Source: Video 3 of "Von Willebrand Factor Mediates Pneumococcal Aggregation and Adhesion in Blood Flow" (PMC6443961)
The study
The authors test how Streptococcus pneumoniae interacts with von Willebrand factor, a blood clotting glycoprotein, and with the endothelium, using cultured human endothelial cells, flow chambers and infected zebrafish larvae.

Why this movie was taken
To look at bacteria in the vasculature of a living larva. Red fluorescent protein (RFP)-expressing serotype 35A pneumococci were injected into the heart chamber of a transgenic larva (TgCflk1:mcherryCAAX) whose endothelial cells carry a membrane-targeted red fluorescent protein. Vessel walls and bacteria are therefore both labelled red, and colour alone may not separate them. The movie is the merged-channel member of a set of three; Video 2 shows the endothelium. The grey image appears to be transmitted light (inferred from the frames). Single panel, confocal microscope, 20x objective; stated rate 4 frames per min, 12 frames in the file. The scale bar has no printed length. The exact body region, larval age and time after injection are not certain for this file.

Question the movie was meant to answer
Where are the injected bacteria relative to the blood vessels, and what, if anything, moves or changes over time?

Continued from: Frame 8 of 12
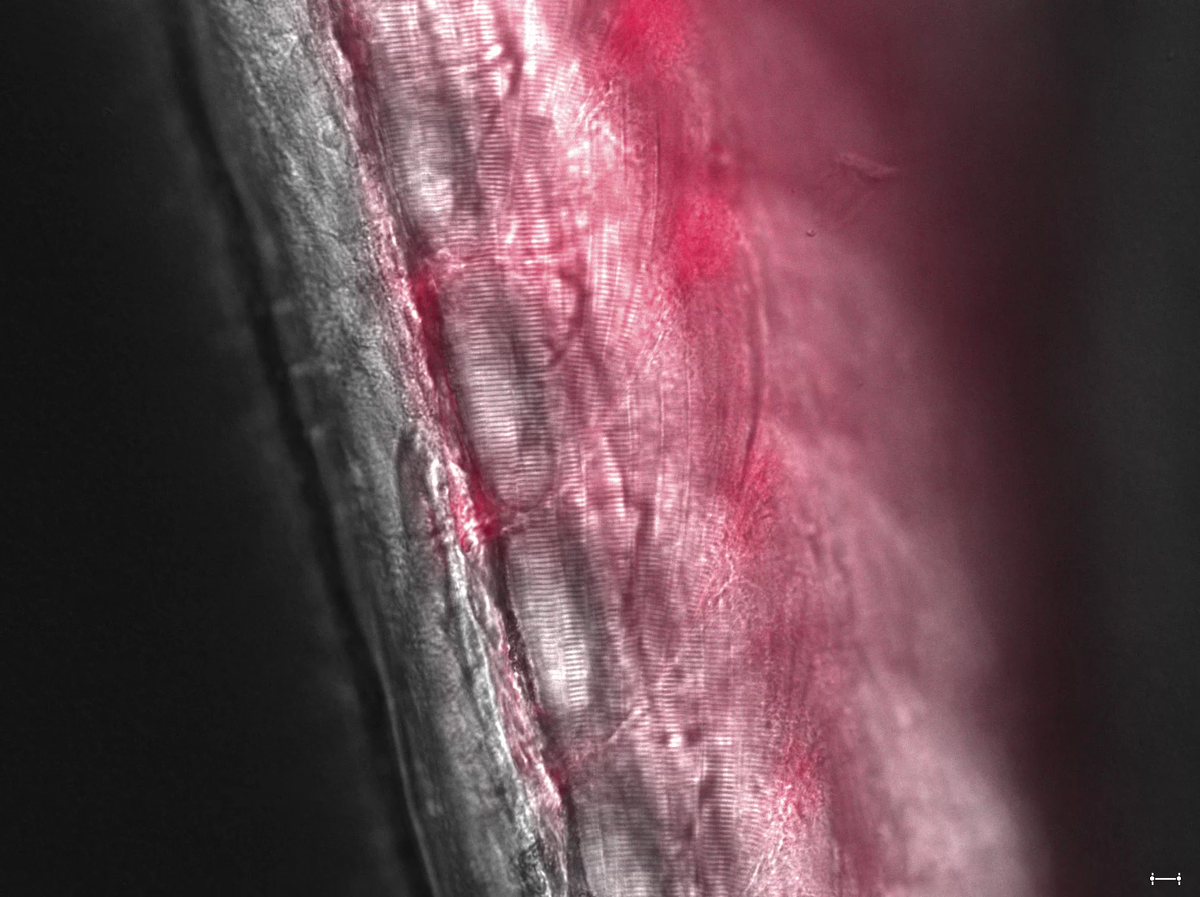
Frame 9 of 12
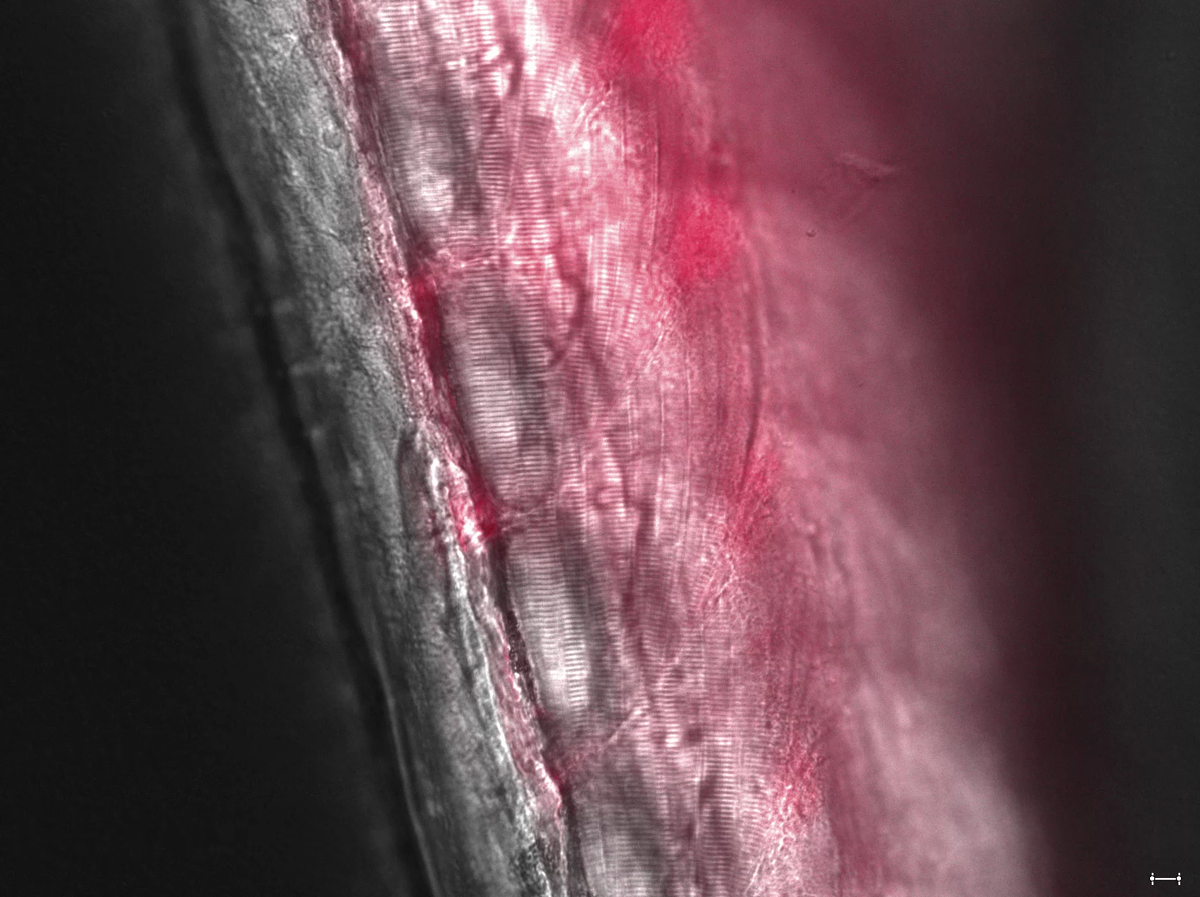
The trunk vessels remain perfused, with unlabelled bodies again rearranged along the marginal vessel and in several intersegmental channels. A rounded body with a darker centre now lies in the channel that joins the middle myoseptal junction, well inside the muscle block. Its outline suits a blood cell caught in passing. Near the oblique myoseptum the bright body persists and the dark spot on its marginal-vessel side is fainter, but the other channels do not repeat earlier states with it. Traffic remains the simplest explanation.

Larvae two days old have been reported with heart rates near 160 beats per minute (PMC10721208). At that rate about 40 beats would pass between these exposures, so the frames can show that contents were replaced but not their speed, direction or rhythm.

The fixed label at the middle junction and in the deeper patches is unchanged, showing neither detachment nor new attachment. The faint labelled patch beside the lower marginal vessel edges about 2 micrometres further from it. Muscle striations keep their places, so there is no visible contraction.

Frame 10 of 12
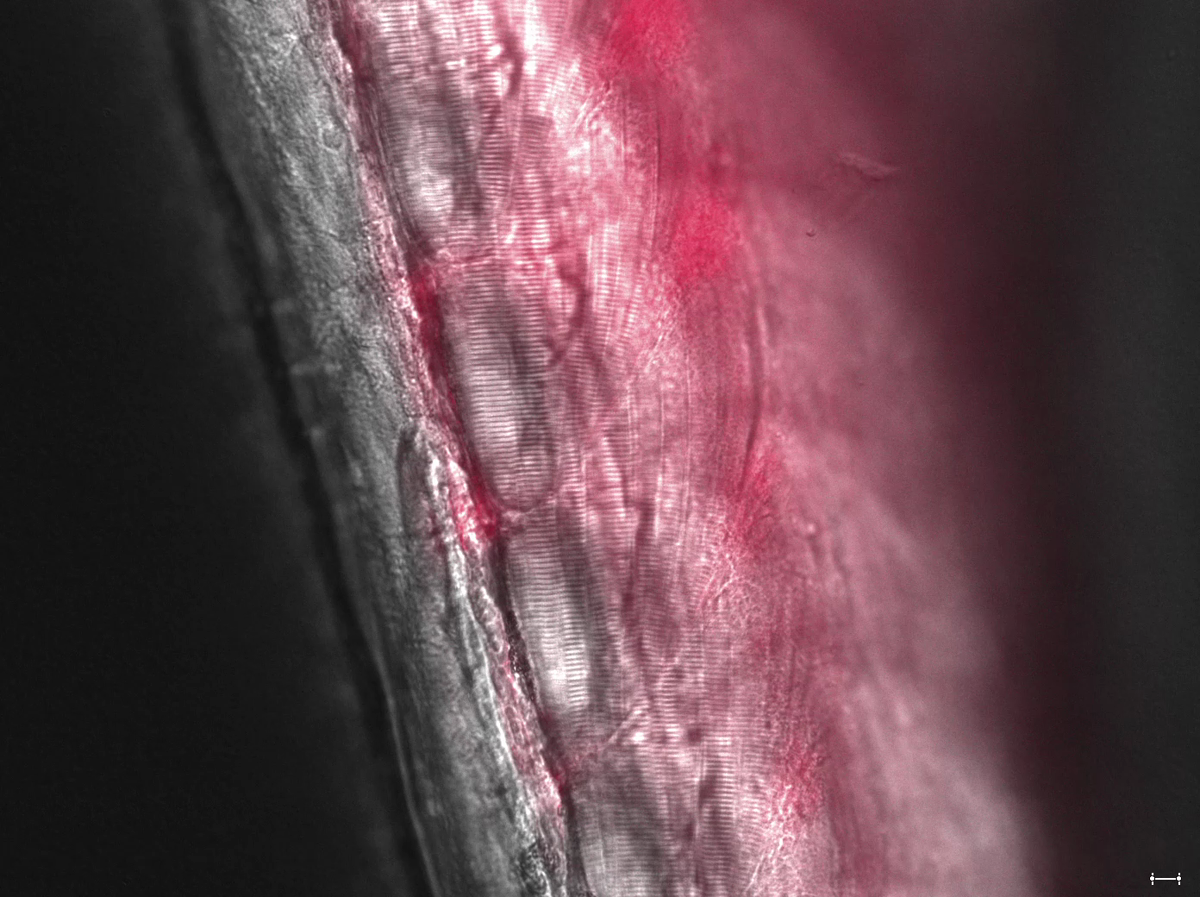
A bright blood-cell-like body again lies about 12 micrometres nearer the marginal vessel beside the oblique myoseptum, in much the same place as in frame 4. Muscle striations now show where the brightest body had been, and the dark spot on the inner side stays put. Recurrence at one place suits cells repeatedly following the same narrow intersegmental channel, and perhaps slowing at the same bend. A different optical depth is less likely because the muscle around it keeps both its position and its usual sharpness.

In the channel at the middle junction a bright body appears close to the branch point, another change of contents without distinct label. The marginal vessel itself holds several oval outlines, as expected of blood cells in its lumen. The label at the junction and in the deeper patches does not change, so there is no new bacterial attachment or release to report.

The faint labelled patch has moved about 2 micrometres more. Since frame 5 it has covered roughly 12 micrometres in 75 seconds, about 10 micrometres per minute, a crawling pace and far below blood flow.

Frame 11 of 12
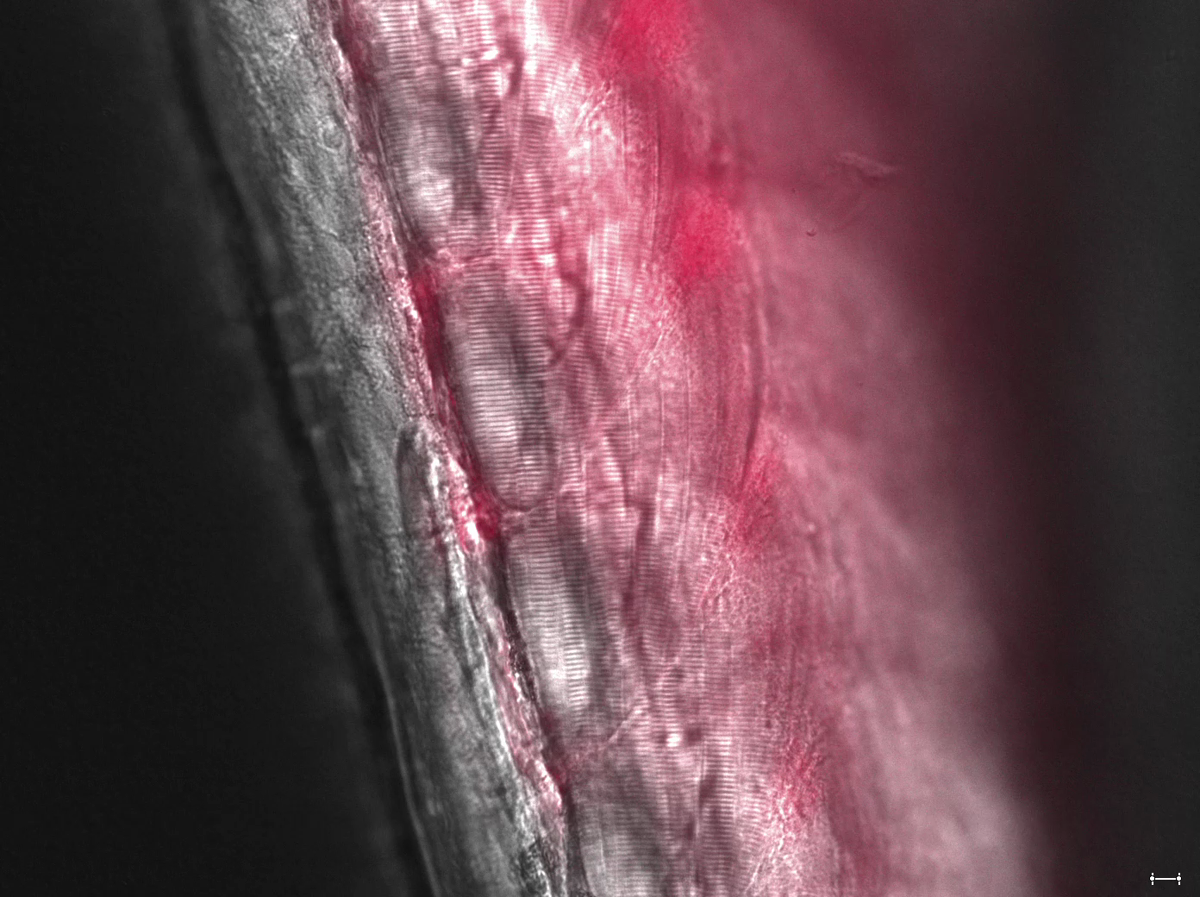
The contents of the intersegmental vessels have turned over once more. Near the oblique myoseptum the bright body is back between two dark spots and the one nearer the marginal vessel is gone, while a strong bright body now stands in the channel one junction above the middle one. The separate channels change in different ways, and the muscle blocks between them do not, so passing blood cells explain the scene without invoking a cycle of focal depths.

At the middle myoseptal junction a bright, elongated refractile body stands out within the labelled area. It is probably a blood cell or phagocyte in the marginal vessel. The label around it keeps its intensity and pattern, so nothing indicates that it brings pneumococci with it, although weakly labelled bacteria could be missed against the endothelium.

The faint labelled patch beside the lower marginal vessel has stopped advancing, and it keeps its brightness. The deeper labelled patches also persist. No attachment to the wall, release from it or escape into muscle is visible in this interval.

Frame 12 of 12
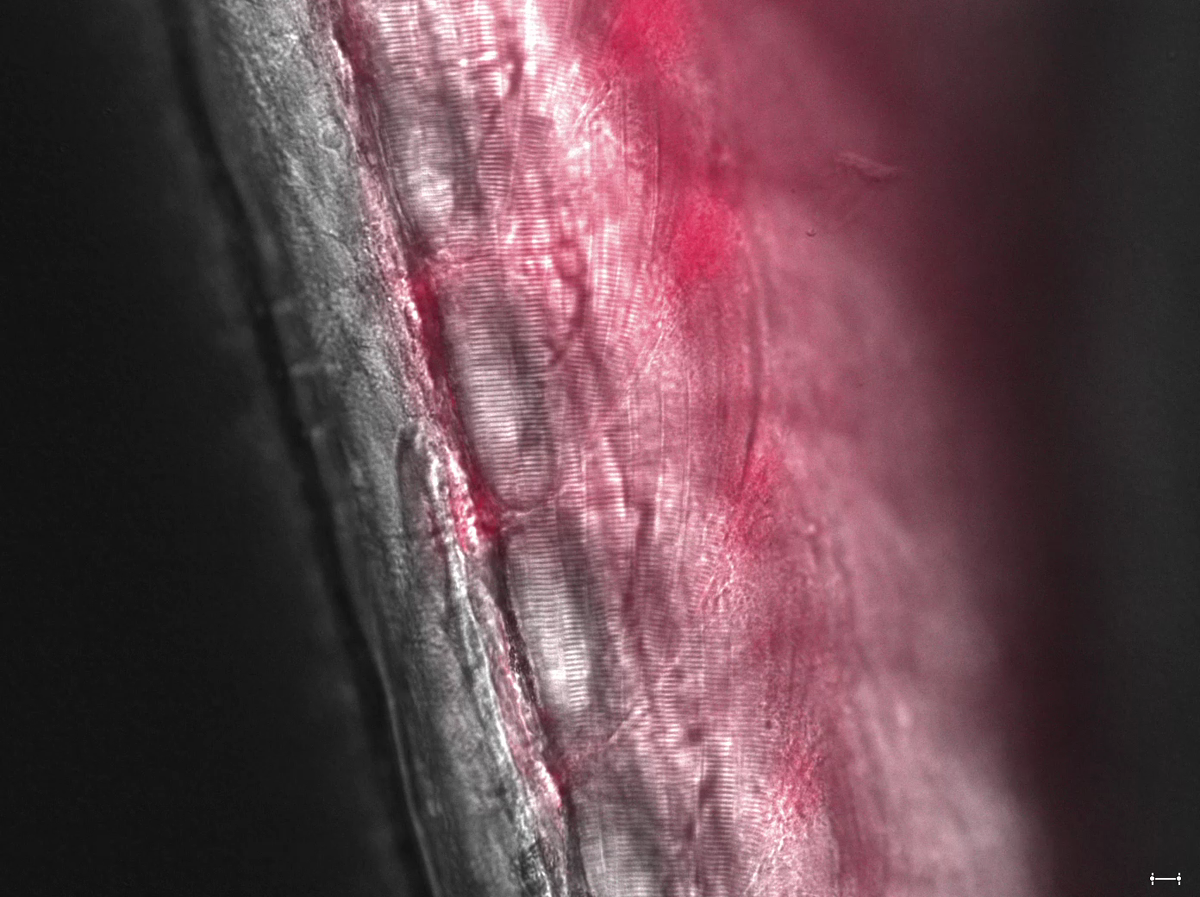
The larva ends the sequence with its trunk vessels still perfused and their labelled walls intact. The bright body beside the oblique myoseptum has faded so that muscle striations show where it lay, and the dark spot on its marginal-vessel side has nearly gone; the refractile bodies at the middle junction and in the other channels have also been rearranged. With the muscle still in register, these are most simply blood cells that have moved on.

The label at the middle junction has the pattern it had at the start, and the deeper patches persist, which fits endothelium, retained pneumococci or both. Against that fixed background, labelled bodies appeared briefly in the marginal vessel in frames 2, 3 and 4, each at a different place, and none as bright has been seen since. They remain the best candidates for bacteria or bacteria-laden cells in the blood.

The faint patch that crept along the lower marginal vessel stays where it stopped. It could be a phagocyte, but nothing identifies the cell or its cargo, and the frames do not test von Willebrand factor.

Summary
In a zebrafish larva, blood can carry pneumococci injected into the heart chamber through the trunk vessels, where they may keep circulating, stick to endothelium or be taken up by phagocytes. This movie nominally covers 165 seconds (12 frames at 15-second intervals). The probable dorsal longitudinal vessel runs along the muscle margin, joined at the myosepta by intersegmental vessels, with denser label at the junctions and labelled patches deeper in the trunk. This label keeps its pattern throughout, as endothelium or retained bacteria would.

The vessels are perfused. Unlabelled bodies, probably blood cells, change places in the marginal vessel and several intersegmental channels between successive frames, while the muscle beside them moves less than half a micrometre and stays equally sharp. Labelled bodies appear briefly in three early frames: a spot about 2.5 micrometres across at 15 seconds, a two-lobed body about 14 micrometres long at 30 seconds, and material at the middle junction at 45 seconds, gone by 60 seconds. Sizes assume sarcomeres of 1.9 micrometres (PMC3179478). A fainter labelled patch creeps along the lower marginal vessel, about 12 micrometres between 60 and 135 seconds, then stops.

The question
The movie answers the question partly. The fixed label follows vessels in every frame, but the shared label prevents assigning any of it to bacteria. The best candidates for bacteria are the transient bodies in frames 2, 3 and 4, in or at the edge of the marginal vessel, each in a different place and gone by the next frame. They show that labelled cargo was mobile or only briefly held; whether they are one body or three, and which way they went, cannot be told. Most other visible change is blood-cell traffic without distinct label. I saw no lasting attachment, and no clear escape into muscle, although the creeping patch may lie outside the wall. Von Willebrand factor is neither labelled nor perturbed here.

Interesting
First, motion is confined to the vessels, so the changing frames map which channels carry blood. I am confident of this, because neighbouring muscle changes far less and the separate channels do not vary in step. Flow speed and direction are lost at one frame per 15 seconds; imaging at many frames per second would recover them.

Second, labelled cargo comes in very different sizes, up to many times the size of a coccus. Large bodies could be bacterial aggregates or phagocytes carrying pneumococci, which would lodge and be cleared differently. Focal clogging of vessels by pneumococci has been reported in infected zebrafish (PMC4992281), but no blockage is seen here. Confidence is good that the bodies are mobile and low about what they are. Green bacteria and a separate phagocyte reporter would decide.

Third, the faint patch moves at about 10 micrometres per minute, a crawling pace unlike free flow. A phagocyte beside or on the vessel wall is my guess; a bacterial cluster slipping along endothelium is less likely. Confidence in the motion is moderate, since the signal is weak and out of focus. A phagocyte reporter, optical sections and uninfected siblings would test it, and reducing von Willebrand factor would test whether it holds bacteria at the wall.

